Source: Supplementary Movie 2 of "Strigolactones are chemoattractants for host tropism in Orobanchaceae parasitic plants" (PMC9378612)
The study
The authors ask how roots of parasitic plants find their hosts. They use the facultative root parasite Phtheirospermum japonicum and test whether strigolactones, plant hormones also released by host roots, affect the direction of its root growth. Other assays use chemical-soaked paper disks; this one uses living rice roots.

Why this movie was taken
It gives the parasite root two intact hosts at once. A P. japonicum root (middle) lies between a wild-type rice root (top) and a root of the rice mutant dwarf10, d10 (bottom), which lacks a strigolactone-biosynthesis gene. Seedlings are on water agar without nutrients. In the paper's assay of this type the two rice roots are about 2 mm apart, under a cover glass, on an upright plate; the movie view seems turned sideways (not stated). Transmitted-light images, no fluorescent marker. One image every 20 min for 48 h, played at 12 frames per second. No printed clock, labels or scale bar.

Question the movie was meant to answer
How does the parasite root grow when placed between a wild-type and a strigolactone-deficient host root?

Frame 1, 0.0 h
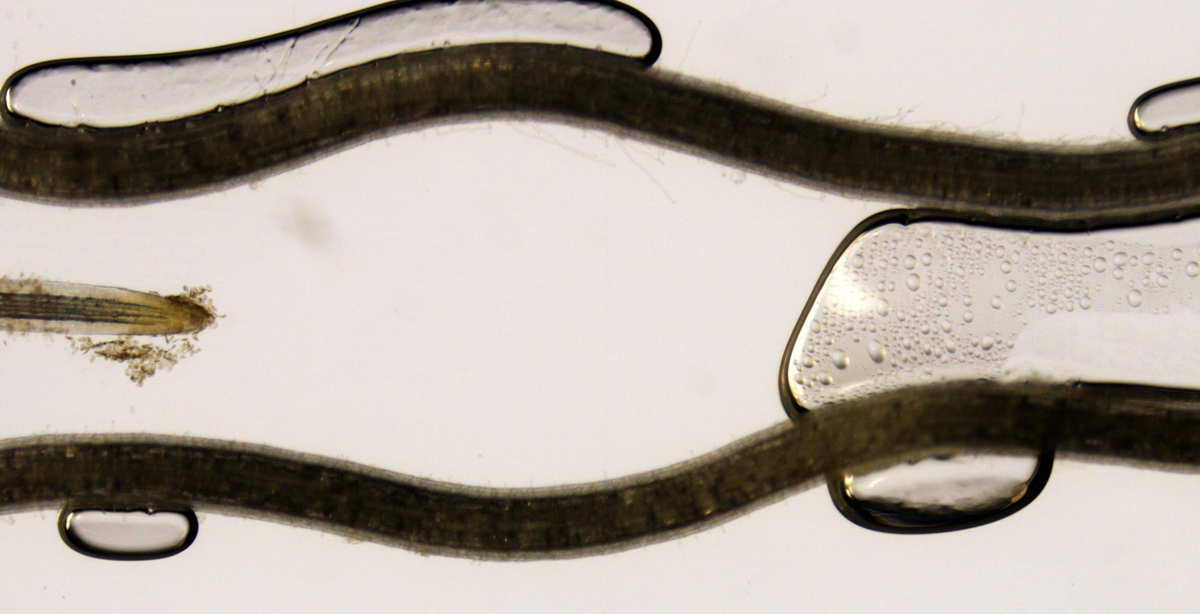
The parasite root starts out straight and nearly equidistant from its two hosts, so no directional choice is visible yet. Its translucent flanks reveal a central vascular strand leading to a dense, tapered tip, where the meristem makes new cells beneath the root cap. The loose material around the tip is probably shed cap cells and mucilage. Just behind the tip, cells elongate and push it forward; the root steers when one flank elongates more than the other, a difference that in other roots usually depends on uneven auxin distribution.

Both rice roots are thick and opaque, and fine root hairs project from the wild type. DWARF10 encodes the carotenoid-cleaving enzyme CCD8, so d10 should release very little strigolactone but still supply other exudates and physical cues. In rice, nutrient shortage, particularly of phosphate, raises strigolactone production, so the nutrient-free agar should sharpen the contrast between hosts. The parasite tip may therefore sit in a strigolactone gradient rising toward the wild type, though nothing here reports the hormone directly. Gravity probably favours growth along the corridor, so a sustained bend would suggest a competing cue. The air pocket farther along could interrupt diffusion through the water film, complicating the gradient there.

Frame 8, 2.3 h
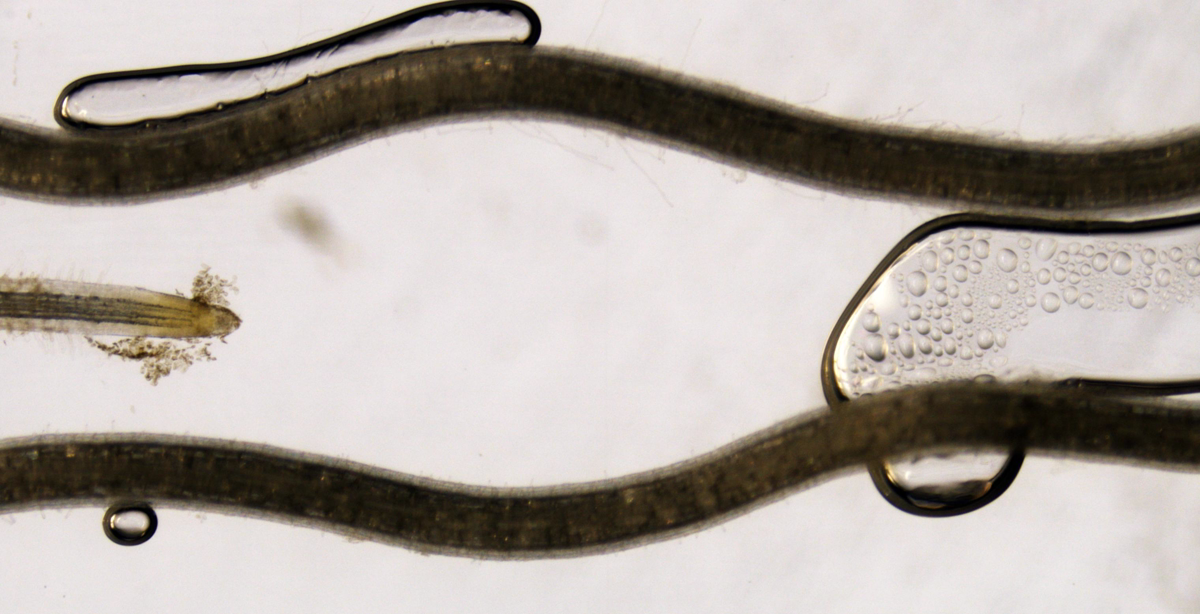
The parasite root is elongating almost straight and has not yet turned toward either host. Its tip has pushed out of the collar of probable shed cap cells, leaving most of that material along its flanks, so turgor-driven expansion behind the meristem is moving the cap forward. If the hosts are about 2 mm apart, the advance is very roughly 0.1–0.2 mm, which is slow. The tip drifts slightly toward d10, but this mostly continues its original slant and is too small to call a bend.

Fine projections on the parasite's flanks now stand out more clearly, probably young root hairs in the maturing zone. A small molecule could diffuse about 1 mm within an hour or so, so the absence of turning may reflect time needed for perception and unequal growth, or a gradient still too shallow.

The air pockets are shrinking, perhaps as gas dissolves and roots respire oxygen; water reoccupying that space could extend the diffusion path between hosts.

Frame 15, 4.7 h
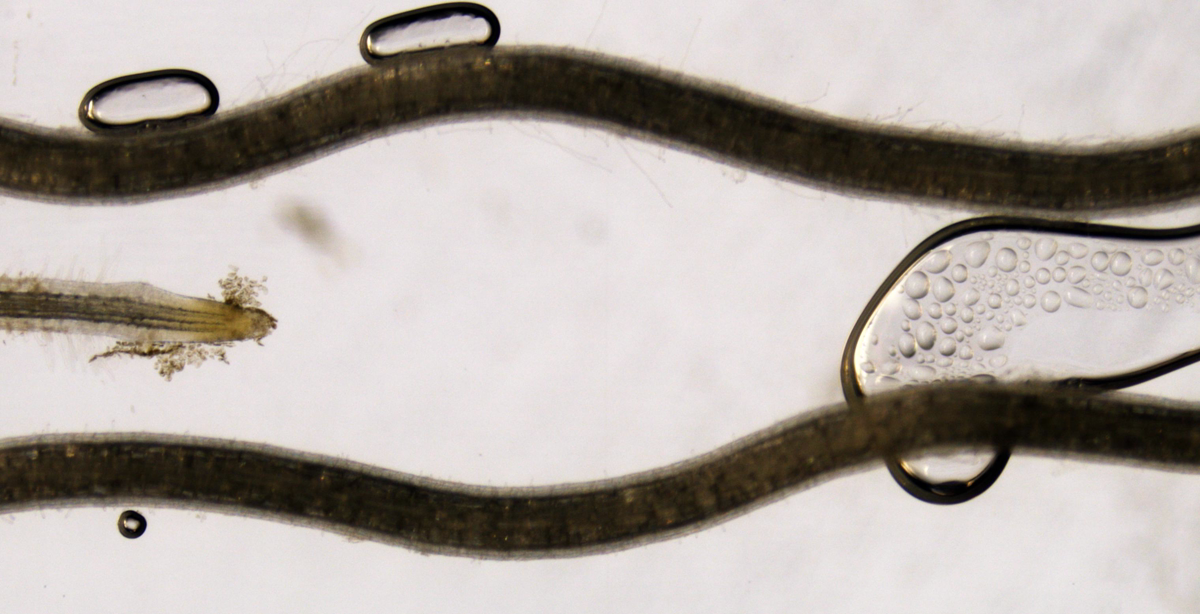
The parasite root keeps elongating between its hosts and has still made no clear choice. If the hosts are 2 mm apart, its tip advanced about 0.2 mm, or roughly 0.1 mm per hour. Its small drift toward d10 has levelled off, a change too slight to call steering toward the wild type.

The probable cap-cell clump on the wild-type side travelled almost as far as the tip, so it adheres to the root. I earlier described this material as mostly left behind, but that fits only the clump facing d10, which moved less. Attached material acts as a rough growth marker, placing most of the expansion behind the apex. The unequal movement could reflect different attachment rather than faster growth on one flank.

A low shoulder has appeared behind the tip on the flank facing the wild type, probably from radial expansion of epidermal or cortical cells. Haustoria also begin as lateral swellings, but this one is too subtle to identify.

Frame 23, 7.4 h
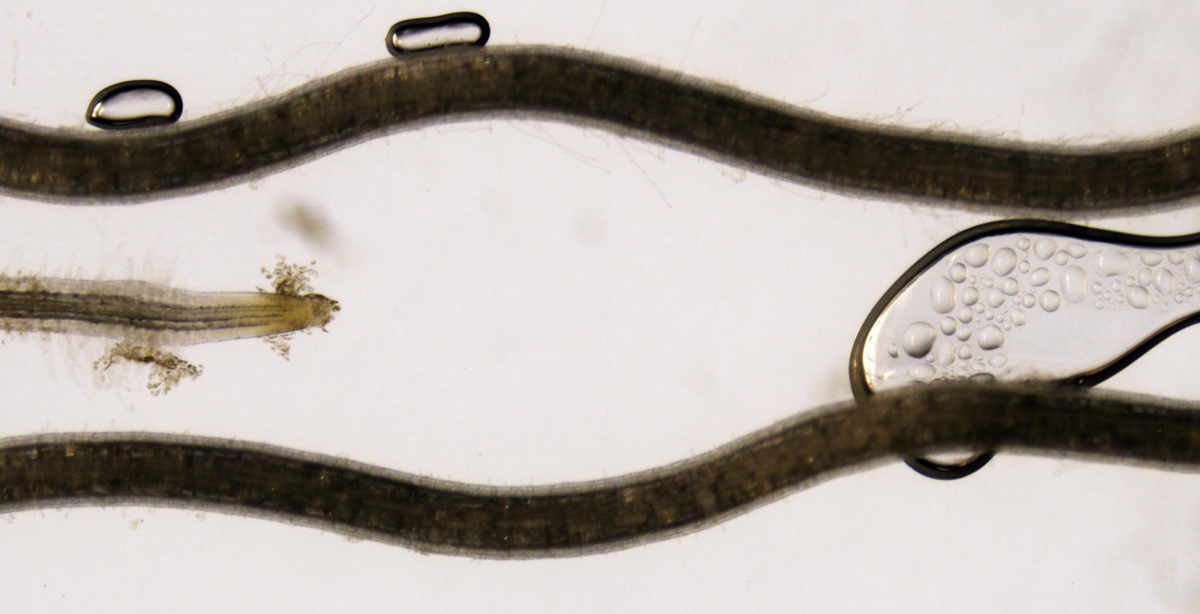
The parasite root has sped up and begun to correct its slant. If the hosts are 2 mm apart, its tip advanced about 0.4 mm, or roughly 0.15 mm per hour. The apex had pointed slightly toward d10; it now lies almost level, with a faint tilt toward the wild type. The d10-facing flank must therefore have elongated slightly more than the other. This could be the start of a strigolactone-guided turn, but gravity or normal tip wandering could produce so small a change.

The shoulder stayed in place while the tip moved away, so the tissue there has probably stopped elongating and expansion lies nearer the apex. The shoulder has become less distinct among lengthening root hairs, which makes a young haustorium less likely. The main d10-facing clump of probable cap cells was left behind, while the wild-type-side clump moved forward but lagged behind the tip, consistent with loose attachment or expansion between the two.

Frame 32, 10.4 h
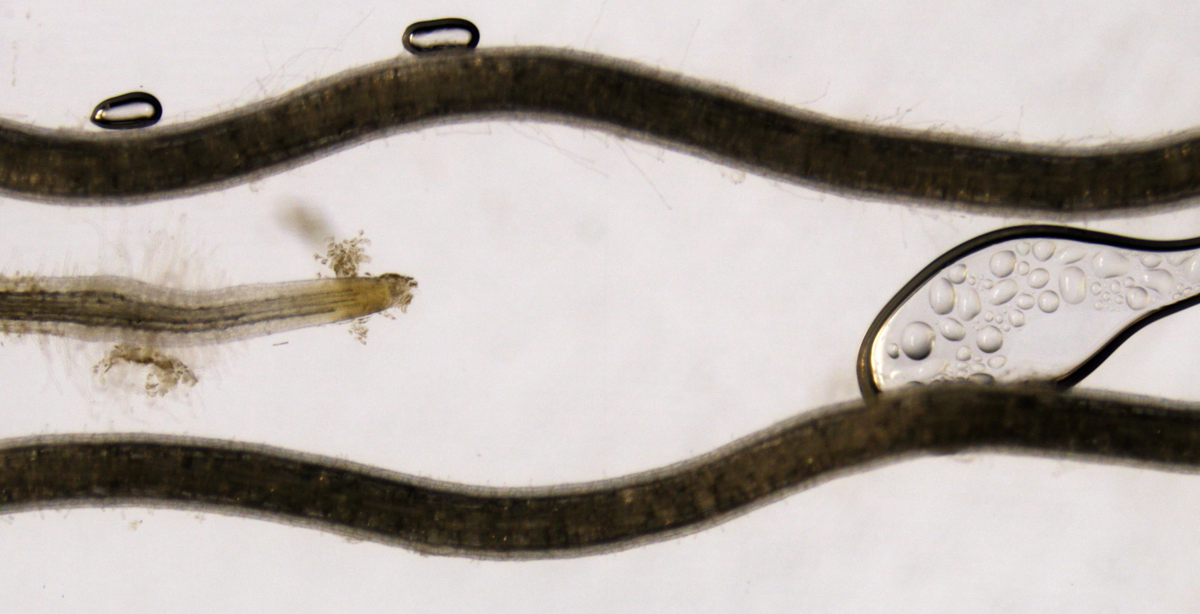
The parasite root has now clearly bent toward the wild-type host. Its older part still slants slightly toward d10, but the tissue behind the tip has curved through level, leaving the apex pointing roughly 10° toward the wild type. The d10-facing flank forms the outside of the bend, so its cells must have elongated more, probably because auxin was unevenly distributed. If the hosts are 2 mm apart, the tip advanced about 0.5 mm, or 0.17 mm per hour, so steering did not require growth to slow.

Gravity now explains the turn less well: if it acts along the corridor, it should restore level growth rather than carry the tip past it. A strigolactone response fits, but normal root waving or another cue remains possible. The wild-type root arches away here, so the parasite has moved farther from d10 without closing the gap to the wild type.

Root hairs have lengthened in the maturing zone on both flanks, showing no obvious host bias.

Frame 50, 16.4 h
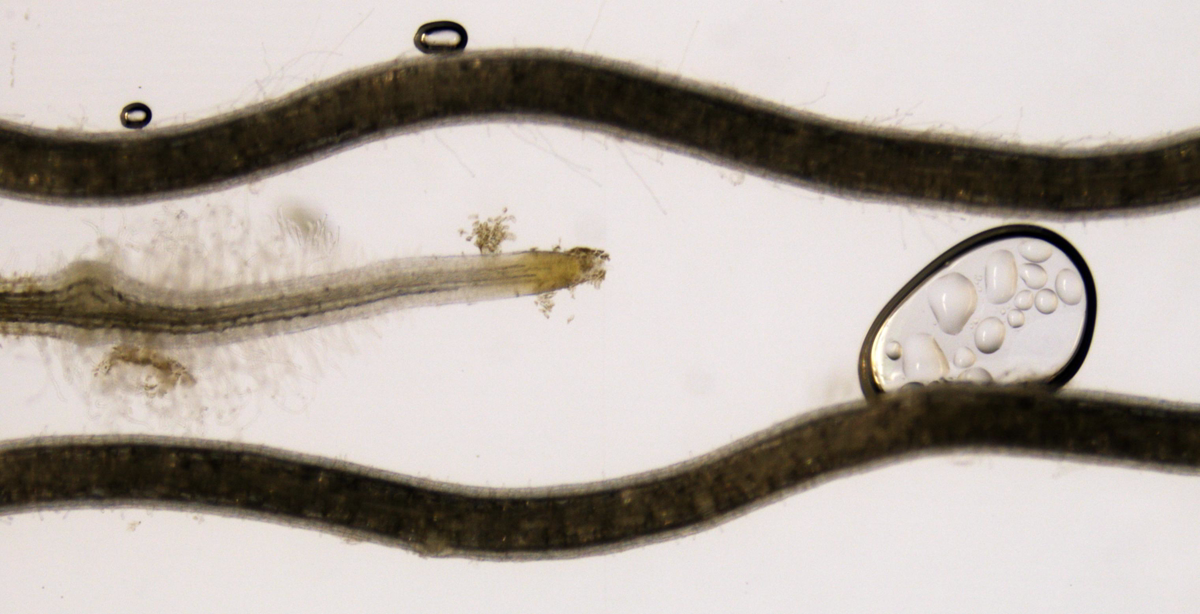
The parasite root is now closing on the wild-type host, but its turn is partly relaxing. The bend kept steepening until about 14 h, then the apex eased back toward level, so the elongation difference between flanks probably shrank or briefly reversed. Ordinary tip wandering or gravity could do this, so one bend still does not prove strigolactone guidance. If the hosts are 2 mm apart, the tip advanced about 1.2 mm, or 0.2 mm per hour, slightly faster than before. It now lies clearly nearer the wild type than d10.

A distinct dome has risen on the flank facing the wild type, roughly 0.3 mm behind the earlier shoulder, so it is a separate swelling. The dark strands beneath it arch outward with it, so inner tissues are involved too. This fits a prehaustorium: in this species, host-facing cells from epidermis to pericycle are dividing by 12 h after infection (PMC6078332), and host quinones and phenolics can induce the organ before attachment. A lateral-root primordium remains possible. Root hairs have lengthened densely on both flanks, so they report maturation or a diffuse host signal rather than direction.

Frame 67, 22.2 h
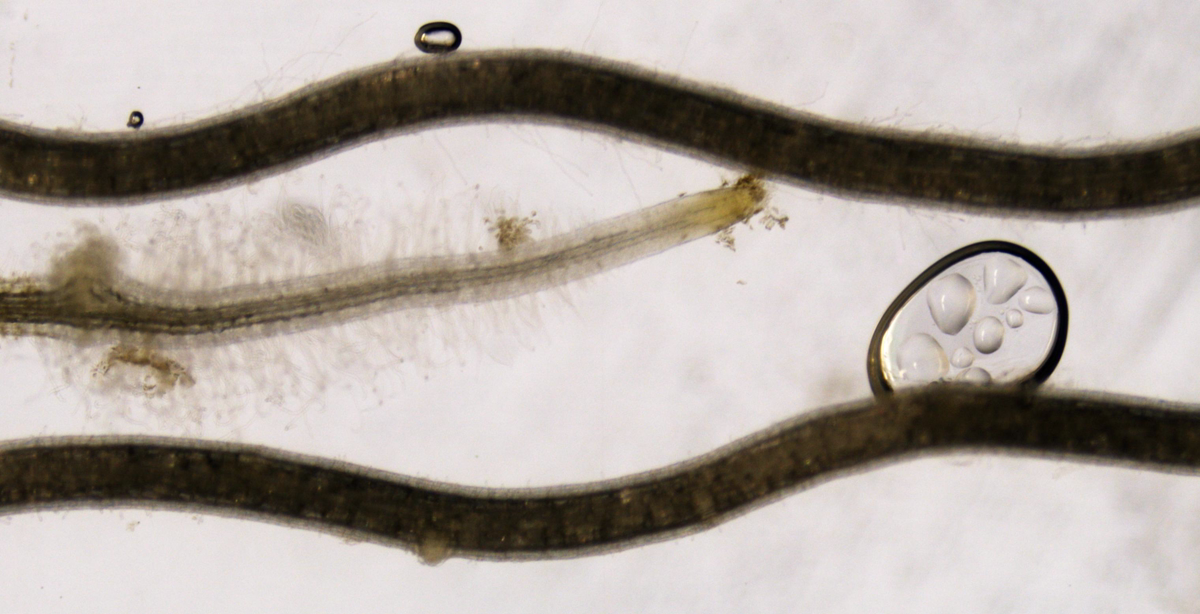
The parasite root has renewed its turn and reached the wild-type host, with its cap now against or almost touching the rice root's edge. The apex, nearly level at 16.4 h, tilted again by about 18 h and now points some 15–18° toward the wild type, so the earlier relaxation was temporary. The d10-facing flank again outgrew the other, which fits attraction to strigolactone. The wild-type root also slopes into the corridor here, however, so geometry helped close the gap. If the hosts are 2 mm apart, the tip kept advancing at roughly 0.2 mm per hour.

The wild-type-side clump of cap material stopped moving forward around 18–18.5 h, so if still attached, it marks tissue that finished elongating when it lay about 0.9 mm behind the tip.

The older dome has put out a dense coat of hairs since about 17 h, the longest reaching to within about 0.1 mm of the wild type. A rounded, host-facing swelling with proliferating haustorial hairs is characteristic of a hemiparasite prehaustorium (PMC6726735), so that is now much likelier than a lateral root. On d10, a first lateral-root bud has broken through the far flank.

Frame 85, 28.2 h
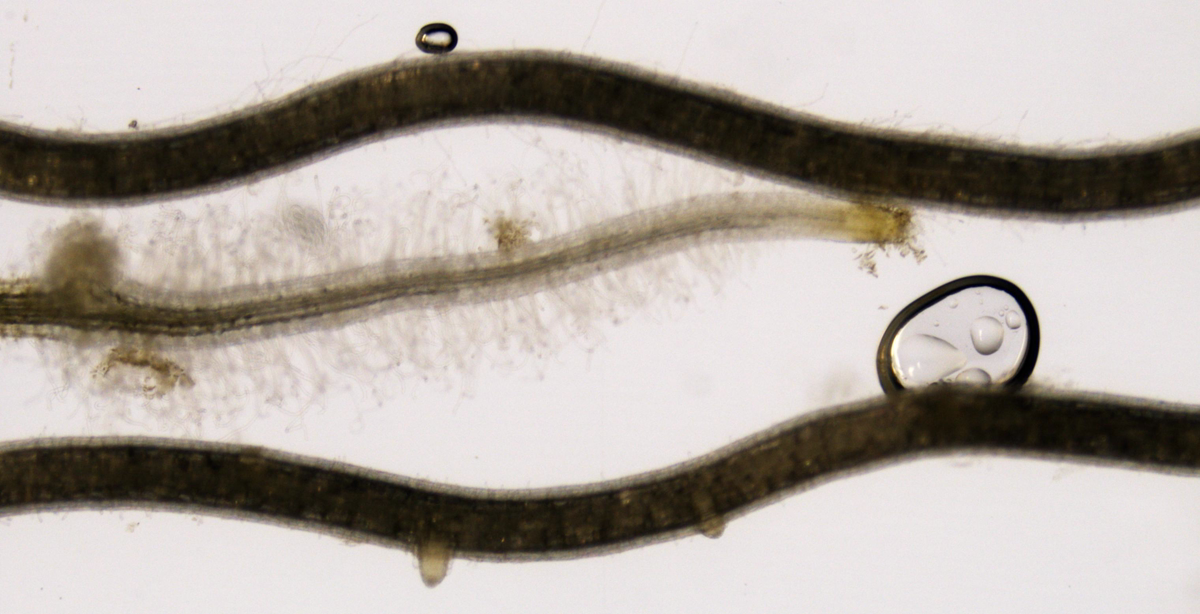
The parasite root has turned along the wild-type host and is now growing against its flank. Soon after arrival, the apex swung from pointing about 15° toward the rice root to nearly level, then tilted slightly back toward d10, matching the host surface. The stiff rice root probably deflected the cap, and extra elongation of the host-facing flank may have helped, as touched roots elsewhere bend around obstacles. If the hosts are 2 mm apart, the tip still advanced at about 0.16–0.17 mm per hour for some three hours after arrival, then slowed to about 0.12. First contact therefore did not brake growth at once; a delayed response or gradual ageing fits better. No swelling marks the contact site yet.

d10 has lengthened one lateral-root bud and begun pushing out a second, both facing away from the parasite. It is therefore still growing, so poor health does not easily explain the parasite's preference.

The hairs on the older dome have grown denser and their tips now reach, or nearly reach, the wild-type root in projection. The dome's solid tissue stays blunt while d10's first lateral elongates. This fits a prehaustorium, whose hairs help it hold a host.

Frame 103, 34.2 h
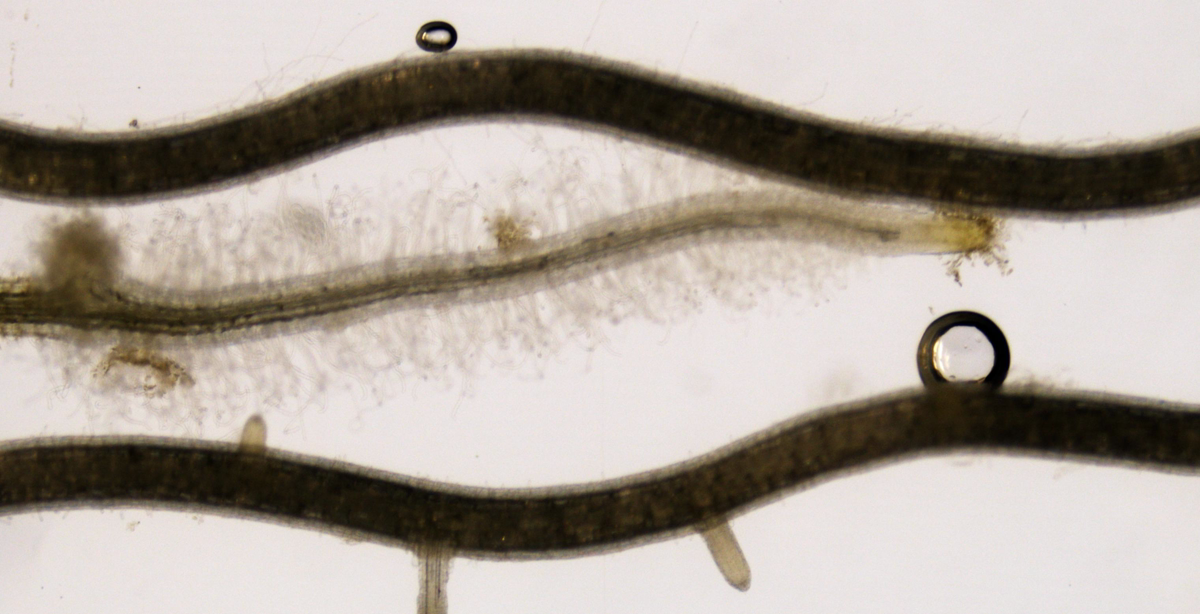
The parasite root is hugging the wild-type host and has steered back to it after a brief swing away. Its apex tilted about 10° toward d10 until roughly 30–31 h, opening a small gap, then returned to about level, and by 34.2 h its d10-facing edge turned slightly toward the wild type. The d10-facing flank must have elongated more again. Pure deflection by a stiff host would not readily bring the tip back, so a continuing attraction is likelier, though touch or normal waving could contribute, and the host surface also slopes toward the tip here.

If the hosts are 2 mm apart, advance keeps falling, from about 0.10 to 0.08 mm per hour. Hairs now reach slightly closer to the apex, consistent with a shorter elongation zone. A dark axial strand near the tip sharpened within about an hour or so, which could be gas entering spaces between cells or maturing vascular tissue. The contact side shows no haustorial swelling.

Hairs on the older dome now appear to touch the wild-type root, so this probable prehaustorium has met its host.

d10 has lengthened both laterals and put out a third, facing the parasite, so its laterals do not simply avoid it.

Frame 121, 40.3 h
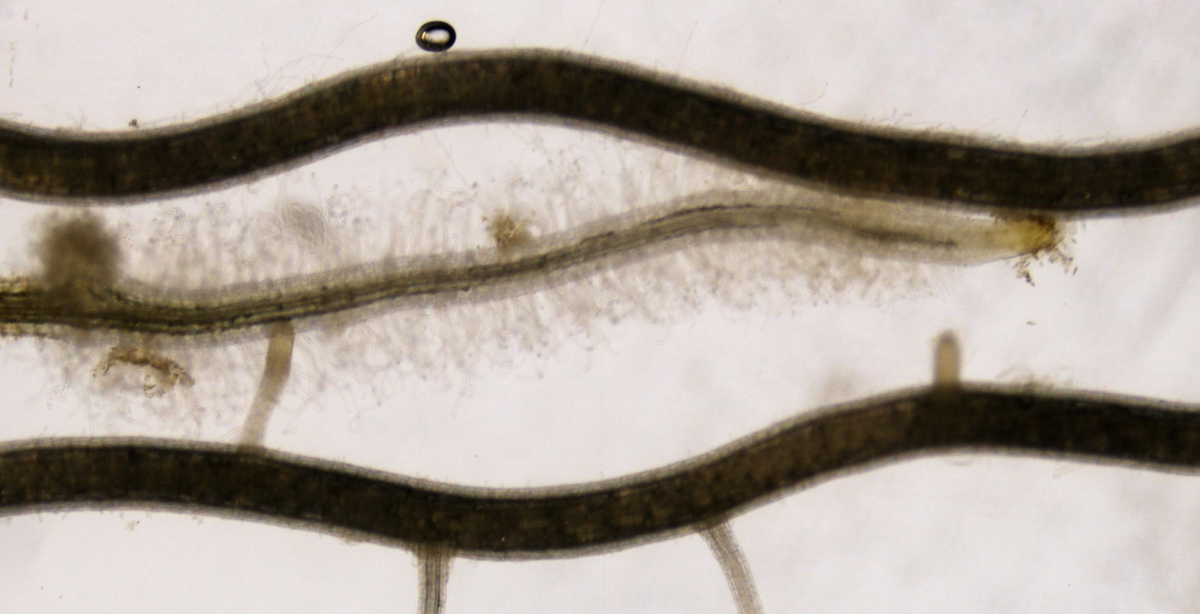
The parasite root is bending into the wild-type host again while its growth slows. Its apex stayed nearly level until about 37 h, then tilted, most clearly by 40.3 h, so the d10-facing flank has outgrown the host-facing one. The cap now presses against or almost touches the rice root. If the hosts are 2 mm apart, advance fell to about 0.07 mm per hour, perhaps through sustained contact or limited nutrients. Root hairs still follow behind the tip, so maturation continues.

The host-facing tissue about 1.2 mm behind the tip has begun to darken locally where it lies against the wild type. This is too faint to identify, but a new haustorium could start this way.

The air pocket beside d10 vanished by 39.3 h, yet the parasite kept turning away. A blocked d10 signal therefore becomes a weaker explanation for its preference.

A fourth d10 lateral emerged from beneath that pocket. The third lengthened until it reached, at least in projection, the parasite's mature flank around 39–40 h and then began to bow, so its tip is probably held while the rest keeps elongating. No haustorial swelling is evident where it meets the parasite, and the older dome remains blunt and hairy.

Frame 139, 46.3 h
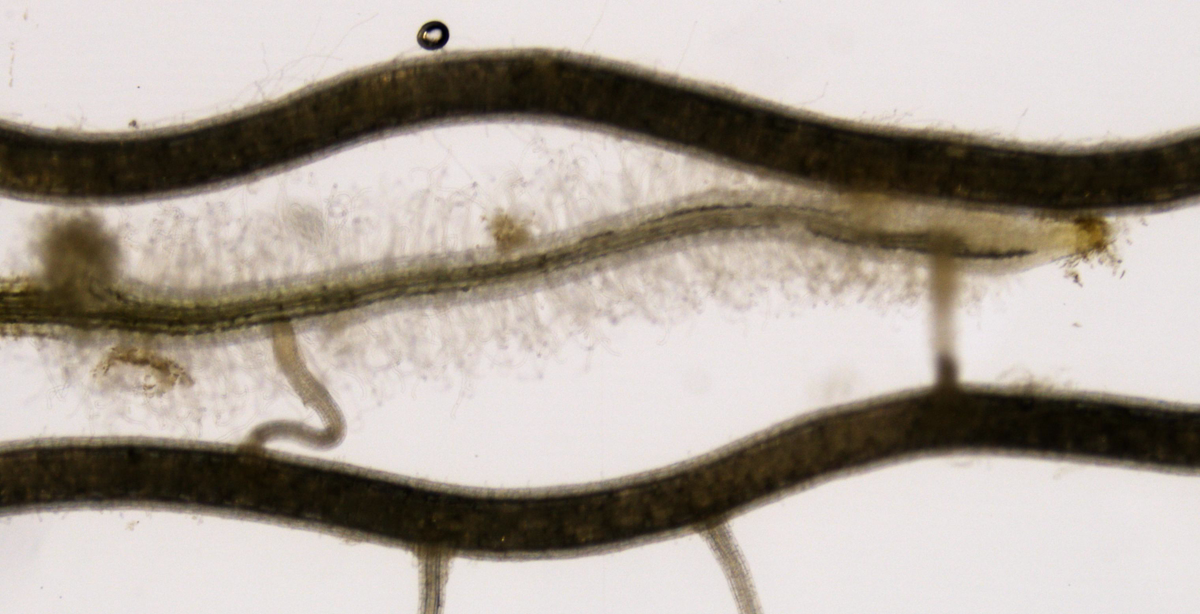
The parasite root stays beside the wild-type host, having grown most slowly at about 40–44 h and then recovered slightly. If the hosts are 2 mm apart, advance was about 0.045 mm per hour at the minimum and about 0.06 by 46 h. The apex leaned further into the rice root around 42–44 h, then eased.

The host-facing flank about 1.5 mm behind the tip has become a distinctly denser, stationary patch against the wild type. It is probably a second haustorium starting at a contact site the tip passed some 20 h earlier, though a rice lateral-root primordium behind it is possible.

From about 45 h the single dark strand near the tip gave way to several sharp parallel lines. So quick a change probably reflects gas filling spaces between cells rather than xylem maturing.

d10's fourth lateral reached the parasite at about 44 h. Its tip then kept advancing in projection, overlapping about half the parasite's width, so it is passing over or under the root. Its base darkened afterwards. The third lateral folded into an S while its tip stayed at the parasite's flank, so it is pinned and buckled by its own elongation. These meetings came from d10's growth, so they do not weaken the parasite's preference for the wild type.

